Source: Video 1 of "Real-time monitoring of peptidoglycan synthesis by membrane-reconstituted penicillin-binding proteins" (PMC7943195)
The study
The authors put purified bacterial cell-wall synthases (class A penicillin-binding proteins, which build peptidoglycan from the precursor lipid II) into artificial membranes and follow their activity and behaviour by fluorescence.

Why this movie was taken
It is part of the characterisation of the enzyme in a flat membrane. There are no cells. E. coli PBP1B with a single cysteine, labelled there with the far-red dye Dy647, sits in a polymer-supported bilayer of E. coli polar lipids on glass, at about 1 protein per 10^6 lipids, imaged by single-molecule TIRF. Spots are labelled PBP1B particles; yellow lines are computed particle tracks. The blue to cyan rings appear to mark detected particles, but their colours are not explained. Left panel: PBP1B without lipid II. Right panel: with 1.5 µM unlabelled lipid II. The activator LpoB was absent. Scale bar 10 µm. The stated rate is 62 ms per frame; the printed clock (00:00 to 03:20 min) does not fit this over about 201 distinct frames, so real timing is unsure.

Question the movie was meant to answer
How do individual PBP1B molecules move in the bilayer with and without their substrate?

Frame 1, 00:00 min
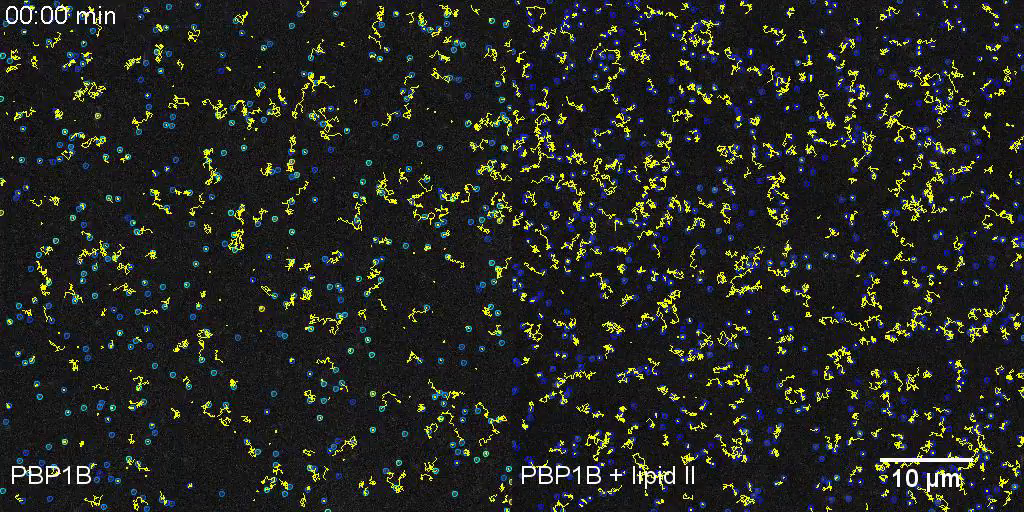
PBP1B is a bifunctional cell-wall synthase anchored by a single transmembrane helix. In E. coli, its glycosyltransferase domain strings lipid II into glycan chains and its transpeptidase domain crosslinks their peptides, while the outer-membrane lipoprotein LpoB stimulates it. Here, the enzyme sits alone in a bilayer of E. coli lipids, with a polymer cushion probably keeping its bulky extramembrane part from sticking to the glass. The experiment asks whether an isolated synthase diffuses freely and whether lipid II, by binding or by being polymerised, changes that motion. Without LpoB, turnover may be slow, and motion alone does not report synthesis.

In both membranes, PBP1B molecules are well dispersed as discrete spots, spaced much as chance would place them and with no large clusters, as expected at about one protein per million lipids. Many tracks are tangled and cover roughly 1 to 4 µm without a shared direction, which fits thermally driven lateral diffusion rather than directed travel. Each track is a trail of where a molecule has recently been, so the clip opens with the recording already under way. With lipid II there are nearly twice as many detected molecules, about 0.2 per µm² against 0.1, probably reflecting reconstitution or labelling density rather than a substrate effect. One frame cannot show which population moves faster.

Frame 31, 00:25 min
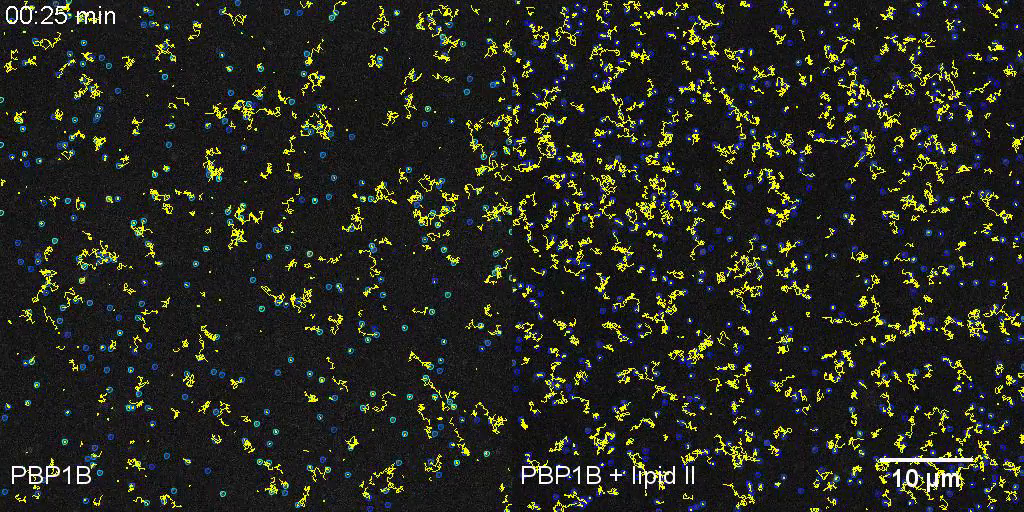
Individual PBP1B molecules keep wandering through both bilayers, and neither population gathers into clusters or drifts in a common direction. Their tracks fold back on themselves over a micrometre or so, as expected for a single-helix anchor jostled by lipids. At the stated frame rate, this interval lasts only about 1.6 s.

The mobile synthases take shorter steps with lipid II. At that frame rate they spread at about 0.2 µm²/s, against nearly 0.3 µm²/s without substrate, a difference of roughly a third that the eye misses. Enzymes slowed by bound lipid II or by growing glycan would give this, but so could a difference between the two membrane preparations.

Not every molecule is equally free. About a fifth without substrate, including a close pair, and nearly a third with it stay almost in place while neighbours move. They are probably caught on the support, at bilayer defects or in poorly fused patches. Because this happens without substrate, stationary molecules cannot by themselves be taken as synthases engaged with glycan.

About one molecule in seven is lost from detection in each membrane, probably as dyes bleach.

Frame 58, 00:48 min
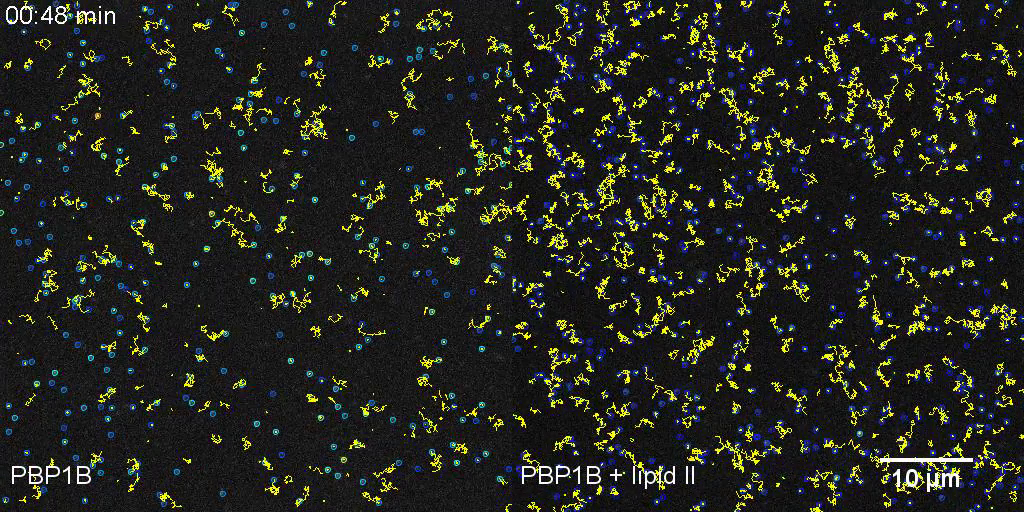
PBP1B keeps diffusing laterally in both bilayers, still without shared drift or clustering, and the mobile molecules with lipid II still take the shorter steps: about 0.2 against 0.3 µm²/s if the stated frame rate holds. For comparison, freely moving PBP1B in living E. coli diffuses at about 0.075 µm²/s (PMC7002073), so the enzyme is more mobile in this simple membrane than in a crowded envelope.

Detected molecules fall by about a tenth more in each membrane, and the drawn trails thin with them. Steady loss of single dyes by bleaching is the likely cause, rather than any change in how the synthases move.

With lipid II, tight knots of track lie beside more open, wandering paths, and about three in ten molecules barely move. The knots could be slower synthases carrying substrate or growing glycan, or molecules snagged on the support. Compact tracks also occur without lipid II, where about a fifth of molecules stay put, so binding cannot be inferred from any one of them.

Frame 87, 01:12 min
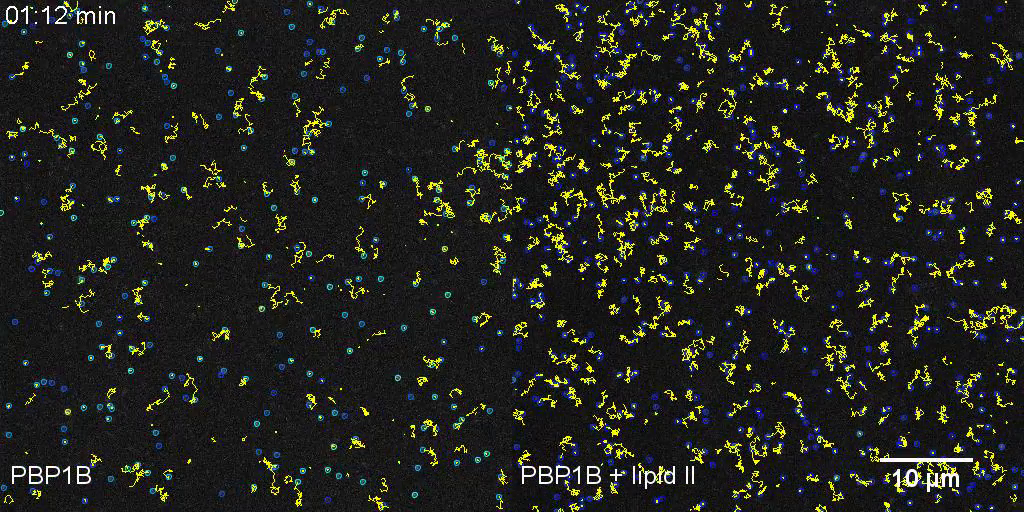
PBP1B remains a population of mostly mobile, separate molecules in both bilayers, and lipid II still produces no halt, gathering or common drift. Detected molecules are redistributed between frames, as lateral diffusion predicts, with steps still shorter where substrate is present.

The stationary minority persists on both sides: roughly a quarter of molecules without lipid II and three in ten with it hold their place while neighbours come and go. They are probably pinned by the support or bilayer defects. In living E. coli, about a fifth of PBP1B is immobile and is thought to be the part inserting new wall (PMC7002073). Here a similar fraction is immobile with no substrate to insert, so immobility is not by itself a sign of glycan synthesis.

Detected molecules and drawn trails thin further in both membranes, by about a tenth over the interval for the molecules. Some trails have no molecule on them, because a trail lingers for about 50 frames, or 3 s at the stated rate, after the synthase has moved on, bleached or been lost. Their thinning follows the loss of visible molecules and cannot be read as slowing.

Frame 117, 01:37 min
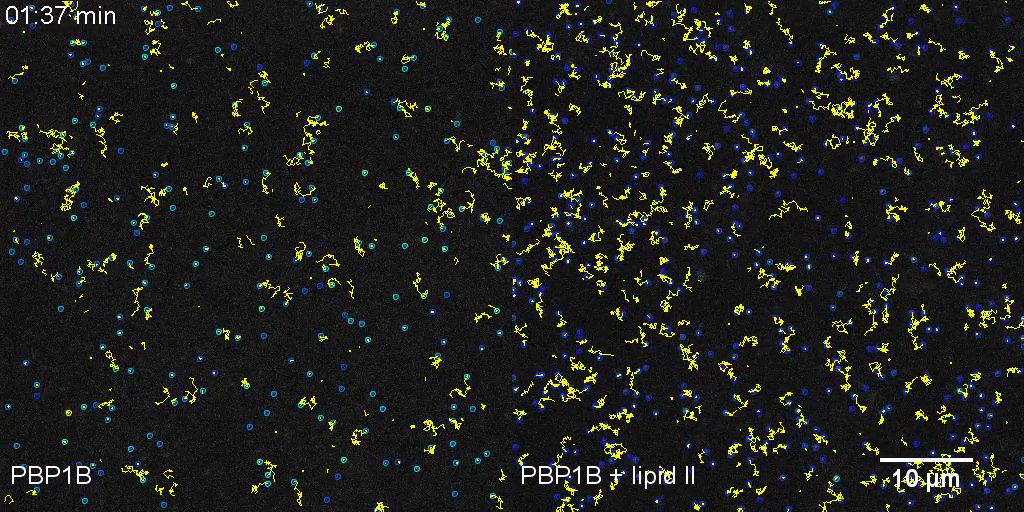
PBP1B shows no new behaviour over this interval: in both bilayers the molecules stay dispersed and mostly mobile, changing position without shared drift or lasting assembly. In the lipid II-free membrane, a handful of molecules come within about 1 to 2 µm of one another near one edge of the field, but they remain separate spots. PBP1B can dimerise in other work (PMC4632607), but these spacings are far too large for contact, and a random scatter of as many molecules gives gatherings just as tight, so this is a chance meeting of independent diffusers.

Molecules that barely move make up about three in ten on both sides. Without substrate, this share has grown because mobile molecules have been lost from view faster than stationary ones, which again fits local trapping that does not need lipid II.

Many detected molecules carry no trail. The trails therefore sample only part of the population, and if quickly moving molecules are harder to link, they may over-represent slower ones. Lipid II still causes no general arrest; it goes with a modest difference, mobile molecules spreading about a quarter more slowly than without it.

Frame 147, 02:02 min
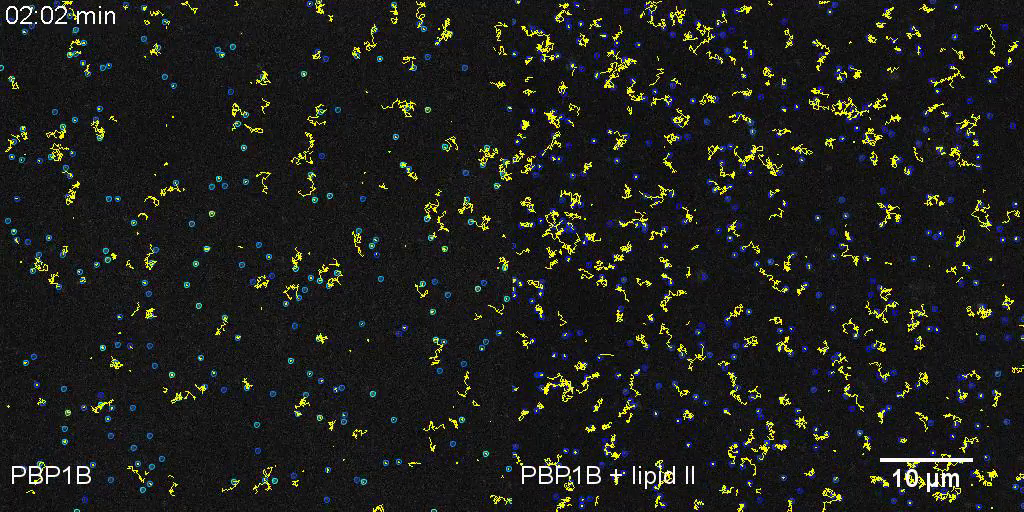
PBP1B keeps diffusing as separate molecules in both bilayers, and lipid II still brings no arrest or shared drift. The nearest thing to a change is in the lipid II membrane, where several molecules come into one patch about 3 µm across and remain loosely grouped there to the end of the interval. They stay distinct spots, most of them still far too widely spaced for direct contact. Independent diffusers at this density form patches as crowded as this by chance alone, so neither a poorly mobile patch of bilayer nor shared glycan product is needed, though one patch cannot exclude them.

Some long, open tracks appear with lipid II as older ones fade, so freely wandering synthases persist alongside compact ones when substrate is present. On average the wandering ones still spread about a third more slowly than those without lipid II, about 0.2 against 0.3 µm²/s at the stated rate. This gap has stayed about the same since the start, so nothing here shows synthases slowing further as glycan accumulates.

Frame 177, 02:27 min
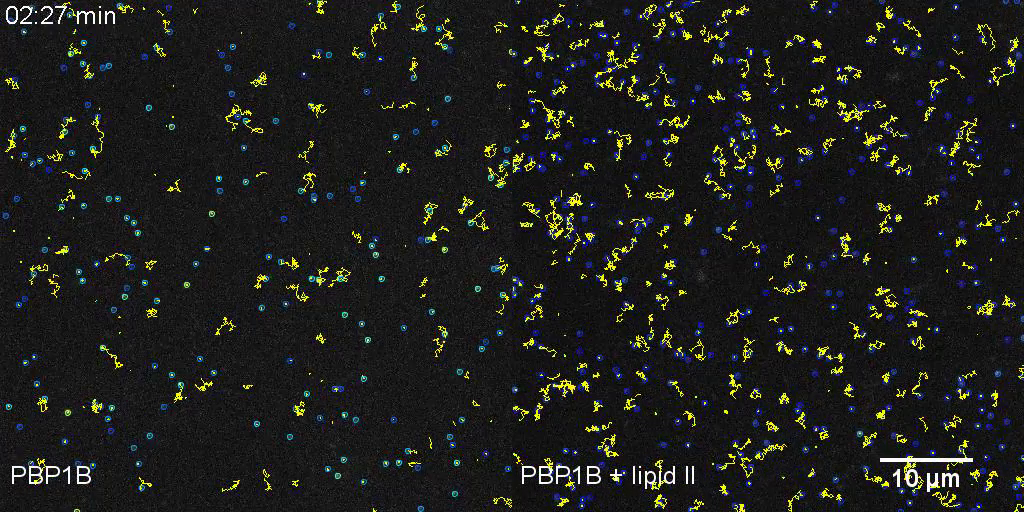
Single PBP1B molecules go on exploring both bilayers by a random walk: successive steps have no memory of direction, and lipid II still causes no arrest or common drift. With lipid II, one path doubles back over about 3 µm while another lengthens. Those synthases are still wandering with substrate present, whether or not they have bound any. A lengthening path also appears in the lipid II-free membrane, as the trail grows behind its moving molecule.

Mobility remains mixed. About a third of molecules without substrate and a quarter with it end almost where they began while neighbours relocate, consistent with local trapping that does not depend on lipid II. With lipid II, several molecules lie within a few micrometres of one another at the end but remain separate spots, so chance crowding still suffices. Fewer molecules are detected again, without substrate about half as many as at the start, and the thinning of the trails follows that loss, probably from bleaching, rather than slowing.

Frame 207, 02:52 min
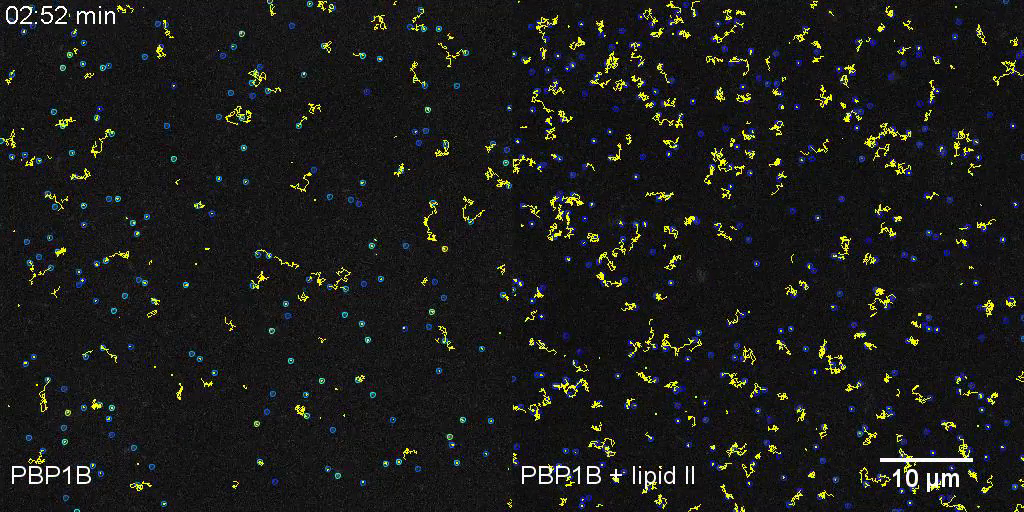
PBP1B mobility is mixed in both membranes, as two contrasting behaviours now show clearly. In the lipid II-free bilayer, one synthase extends its path outward over about 4 to 5 µm, among the longest excursions so far, as occasional long runs of a random walk allow. With lipid II, the longest paths also reach about 4 µm, so substrate does not abolish long excursions. Meanwhile about three in ten molecules on each side hold the same position while neighbours relocate around them. With lipid II these could be held by glycan product, yet pinning to the support or a bilayer defect explains both membranes without invoking synthesis.

The effect that does separate the membranes lies in the moving molecules, which take somewhat shorter steps with lipid II. A synthase holding a growing chain, which stays lipid-linked at one end, could be dragged in this way, though membrane differences remain possible.

The loose group of molecules noted with lipid II thins by the end, with fewer detected there and none visibly merging. Diffusion away, with bleaching, suffices, which favours chance crowding over a lasting assembly.

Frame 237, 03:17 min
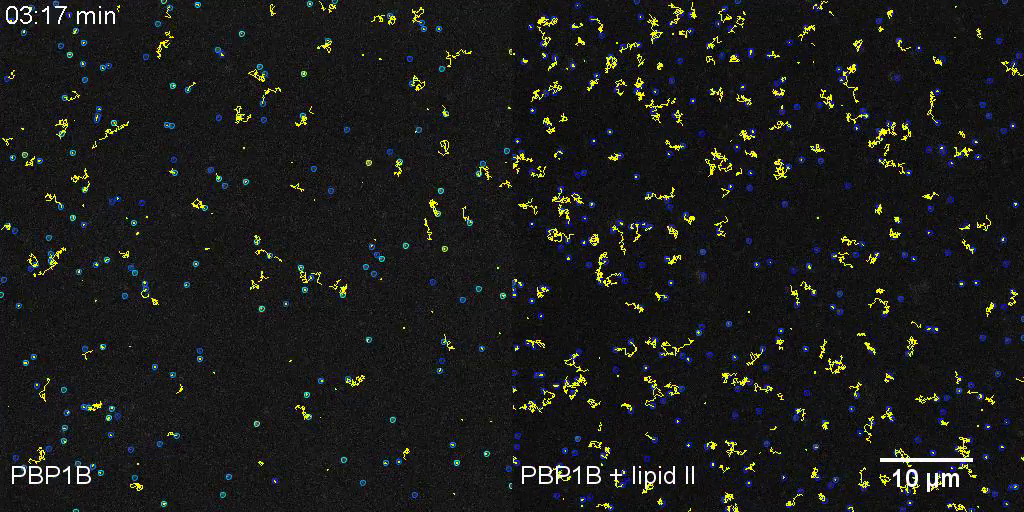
In both bilayers, PBP1B ends as it began: dispersed single molecules, most of them wandering laterally, with no lasting assembly or common drift. Paths stretch to about 4 to 5 µm without lipid II and about 4 µm with it, showing that long random excursions still occur on both sides.

With lipid II, two molecules about 1 µm apart stay almost fixed for most of the interval while their neighbours relocate. Even that spacing is far beyond direct contact. PBP1B made strands averaging a little over 25 disaccharides in vitro (PMC4632607), only some tens of nanometres, so one chain could not bridge it. Separate pinning by the support or a bilayer defect is therefore more likely than shared product, and similar fixed pairs occur without lipid II.

Overall, substrate does not immobilise the population: about three in ten molecules are stationary in each membrane. What differs is the speed of the rest, about 0.2 µm²/s with lipid II against 0.3 without it at the stated rate, as in every earlier interval. Bound lipid II is small beside the enzyme and should add little drag, so growing glycan is the likelier biological brake, if the difference comes from substrate at all. Well over half of the molecules first seen without lipid II, and just over half with it, are no longer detected, probably mainly through bleaching.

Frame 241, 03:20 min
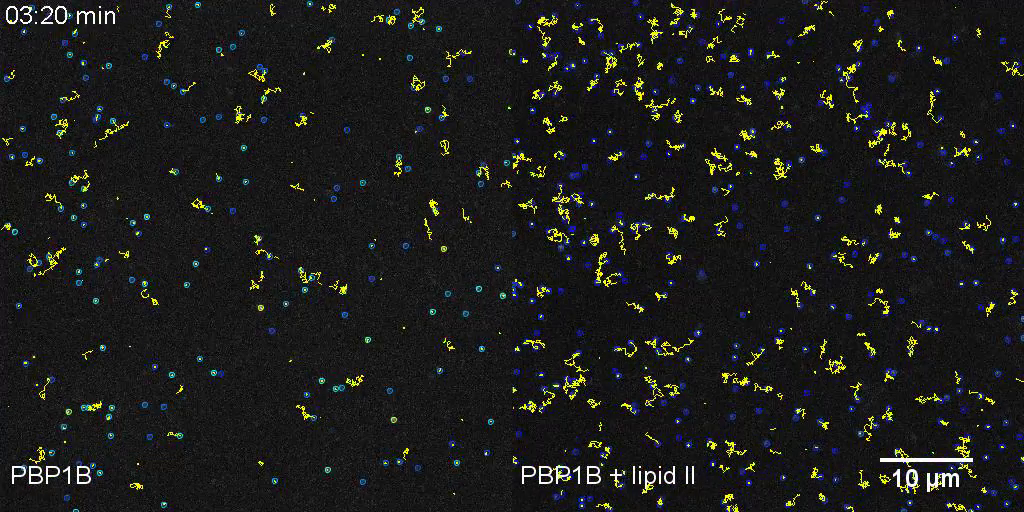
PBP1B shows no new response in these last moments: both populations stay dispersed, without shared drift or assembly. Many molecules barely move, with and without lipid II, while some spots are lost and others appear. This is not evidence of arrest. The interval spans only about three frames, or roughly 0.2 s at the stated rate, when even a freely diffusing synthase with the mobility measured earlier would shift only about 0.4 to 0.5 µm.

With lipid II, one molecule becomes detectable exactly where a tiny track already lay and then stays there. Probably a slow or pinned molecule was missed briefly, because its dye blinked or was too dim. Such gaps would make some disappearances detection losses rather than departures.

The movie therefore supports individually mobile synthases with or without substrate, moving by a random walk that is modestly slower where lipid II is present. It cannot say whether binding, synthesis or a difference between the membranes causes that slowing.

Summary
PBP1B, an E. coli cell-wall synthase held in the membrane by one transmembrane helix, polymerises lipid II into glycan and crosslinks it. Here it sits without LpoB in a supported bilayer, where thermal jostling moves it laterally. At 00:00, both membranes contain well-dispersed single molecules, and irregular, folded paths without shared direction point to diffusion; steps show no directional memory and no net drift. The population stays dispersed to 03:20. Loose gatherings form without substrate by 01:37 and with lipid II by 02:02, but they are no denser than chance would give. Excursions of about 4 µm or more occur on both sides, and so do near-stationary molecules, which make up about a fifth to a third of those detected. The mobile molecules take shorter steps with lipid II throughout. Detected molecules fall steadily, by nearly 60% without lipid II and just over 50% with it, probably mainly from bleaching. The tracks are trails of about the last 50 frames, so they thin as molecules are lost and do not measure slowing. The clock advances one unit per distinct frame, whereas the stated frame rate implies about 12 s in total, so absolute diffusion values depend on that rate. The movie does not report synthesis.

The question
Individual PBP1B molecules mostly make random walks with and without lipid II, and lipid II neither immobilises the population nor gives it a direction. Mobile molecules are slower with it: linking detected positions gives about 0.2 µm²/s against 0.3 without, at the stated rate. If both panels share the frame rate, a reduction of about a quarter to a third stands whatever the clock. It holds in every quarter of the field and every interval from 00:00 to 03:17, and remains when the two membranes are compared at similar molecule density. It does not grow with time. This is one membrane of each kind, so preparation differences are not excluded, and the movie cannot tell substrate binding from glycan growth. Replicate membranes are needed.

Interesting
First, mobile and nearly fixed molecules coexist in both membranes throughout. Without lipid II the fixed share rises from about a fifth to nearly a third by 03:17, as mobile molecules are lost faster. Mixed mobility is certain; trapping on the support or at defects is its probable cause. In living E. coli about a fifth of PBP1B is immobile and presumed active (PMC7002073), so immobility without any substrate here is a caution. Varying the polymer cushion and tracking a labelled lipid alongside PBP1B would test trapping.

Second, the slowing with lipid II lies in the moving molecules, with no consistent excess of arrested ones. Synthases dragging lipid-linked glycan would fit, and bound lipid II alone should add little drag, but confidence is low. Comparing step sizes with moenomycin, a glycosyltransferase-inactive mutant, added LpoB, or muramidase digestion of the product could separate binding, synthesis and membrane differences; a labelled lipid tracked in both membranes would show whether the bilayer itself is slower.

Third, molecules gather loosely within a few micrometres but remain separate (01:37 without lipid II; 02:02 with it, thinning by 02:52). Randomly placed molecules at the same density gather as tightly, so chance is the likeliest explanation. Two-colour co-tracking or FRET would test for contacts too close to resolve here.

